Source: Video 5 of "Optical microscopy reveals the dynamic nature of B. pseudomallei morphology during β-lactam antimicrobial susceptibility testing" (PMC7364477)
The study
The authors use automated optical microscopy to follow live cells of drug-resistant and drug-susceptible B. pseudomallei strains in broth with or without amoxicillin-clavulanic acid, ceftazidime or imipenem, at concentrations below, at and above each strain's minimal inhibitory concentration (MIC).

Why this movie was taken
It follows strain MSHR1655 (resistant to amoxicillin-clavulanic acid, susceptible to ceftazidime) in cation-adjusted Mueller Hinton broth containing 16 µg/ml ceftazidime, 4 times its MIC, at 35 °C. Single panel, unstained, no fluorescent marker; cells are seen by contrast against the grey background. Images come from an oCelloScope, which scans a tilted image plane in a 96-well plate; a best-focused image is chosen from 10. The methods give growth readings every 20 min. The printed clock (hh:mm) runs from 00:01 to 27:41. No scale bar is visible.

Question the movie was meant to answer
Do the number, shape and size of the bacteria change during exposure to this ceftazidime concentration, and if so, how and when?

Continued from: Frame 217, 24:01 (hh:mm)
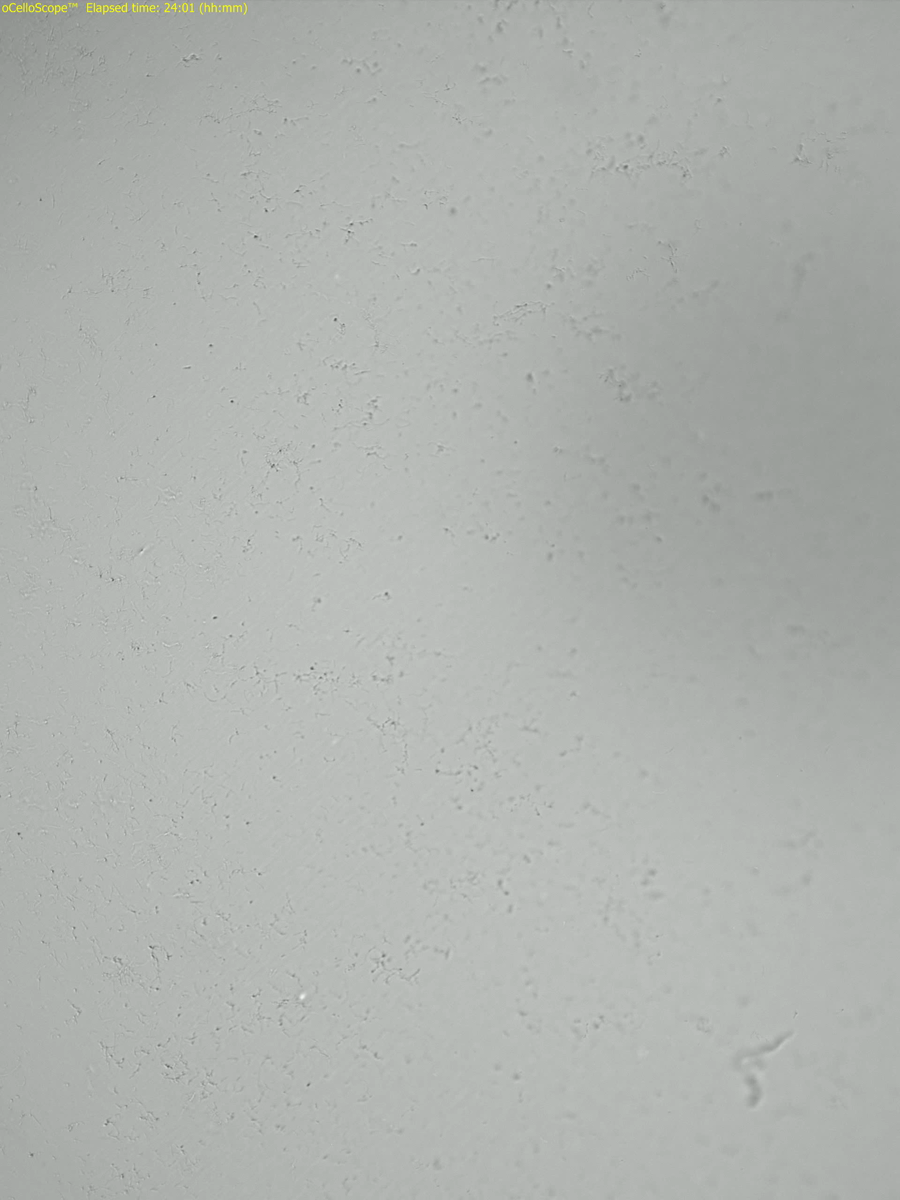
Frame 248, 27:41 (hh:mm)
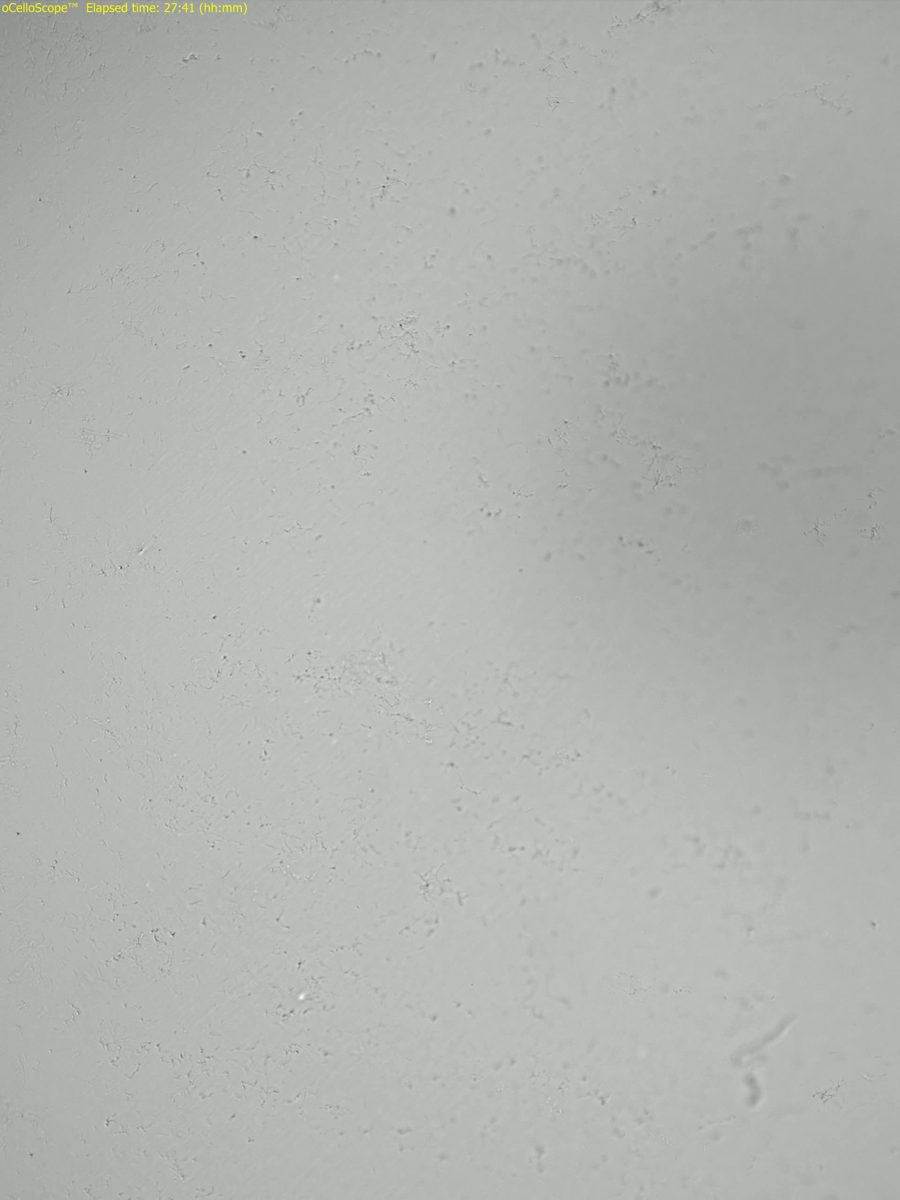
The bacterial population ends the movie without recovery, and its remains keep fading and shifting slowly. Dark material falls by less than a fifth between 24:01 and 27:41, while two loose strands of remnants gather into one denser tangle at about 26:00 to 26:40, then open again. That reversal points to folding, drift or refocusing of tethered debris rather than growth. Another fine, thread-like tangle stays attached in one place and does not enlarge over these hours, so it is not a regrowing group. A few small, sharp, branched tangles now stand out among blurred neighbours, so they probably lie at another height.

Overall, ceftazidime at 4 times the MIC lets the cells grow for about seven hours, with clear filamentation from about four. Rounded bodies, probably bulges, then multiply from about 06:40 to 07:00, and dense material declines from about 08:00, apparently through lysis. This order fits blocked septation, probably through PBP3, followed by wall failure. Object counts mislead throughout, because filaments hide missed divisions and fragments mimic cells. Viability remains untested.

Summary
*B. pseudomallei* keeps its rod shape by coordinating wall synthesis along its sides with septum building at mid-cell. Ceftazidime is known from other work to target PBP3, and *B. pseudomallei* variants that have lost a PBP3 grow as filaments (PMC3712167). The movie fits a septum block but does not show the molecules. Sparse specks at 00:01 increase over about 100 minutes, through settling and perhaps some division. From about two hours, groups of touching short cells enlarge in place into tangles, while single rods lengthen only modestly. After about four hours the cells become clear filaments, and by 06:41 the tangles form open networks. Growth levels off between 07:00 and 07:40, as rounded bodies, probably bulges, multiply on the filaments. From about 08:00 the networks break up, and by 10:01 rounded bodies and short pieces replace most long threads. Turgor probably pushes membrane through weak wall sites, and the cells then lyse or round up as spheroplasts. Dense material falls throughout 10:01 to 17:01 and more slowly afterwards, probably as cytoplasm leaks and envelopes decay. Scattered remnants persist to 27:41 without regrowth.

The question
Yes, shape and size change clearly. Short specks become modestly longer rods by 03:41 and filaments between about four and seven hours (03:41 against 07:21). Rounded bodies appear from about 06:40 and are most numerous near 09:30, and fragments become sparse and paler by 13:21 and 20:41. Number is answered only partly. Visible objects rise, merge into networks, multiply as fragments and then decline, but filaments hide missed divisions, fragments mimic cells, and settling, drift and focus alter the count. So the movie supports filamentation followed by probable lysis, without recovery by 27:41. It does not measure viable cells. It holds no drug-free control, and the drug and strain in a companion movie recorded over the same hours are not stated. There, short rods clump and then fill the field: isolated rods are as long as here at 03:41 but shorter by 06:21. Clumping and early lengthening alone are therefore weak evidence of a drug effect; the later filaments, rounded bodies and collapse are much stronger.

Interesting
First, biomass grows for about seven hours before widespread collapse. In other bacteria under β-lactams, the chance of lysis rises steeply with filament length, and accumulated wall damage is one proposed reason (PMC10333910). I am fairly sure of the delay here, unsure that length is the trigger. Following single cells with a fluorescent wall label and a membrane-integrity dye would test it.

Second, remnants move as deforming units for hours, most clearly between 17:01 and 24:01. Released DNA, exopolysaccharide or tangled envelopes may tether them; extracellular DNA is crucial for establishing *B. pseudomallei* biofilm (PMC9852466). I am moderately sure they are linked, though shared flow is an alternative. Adding DNase or polysaccharide-degrading enzymes, with a DNA stain, would distinguish these.

Third, a few dots and short rods stay in place to the end without growing. They could be persisters, spheroplasts, dead cells or debris. Another strain leaves a small culturable fraction after 24 hours in 100 times the MIC of ceftazidime (PMC3969222), so survival is possible, but my confidence that any seen here are alive is low. Washing out the drug while imaging, with plating and MIC retesting, would show whether survivors exist and whether they are resistant.

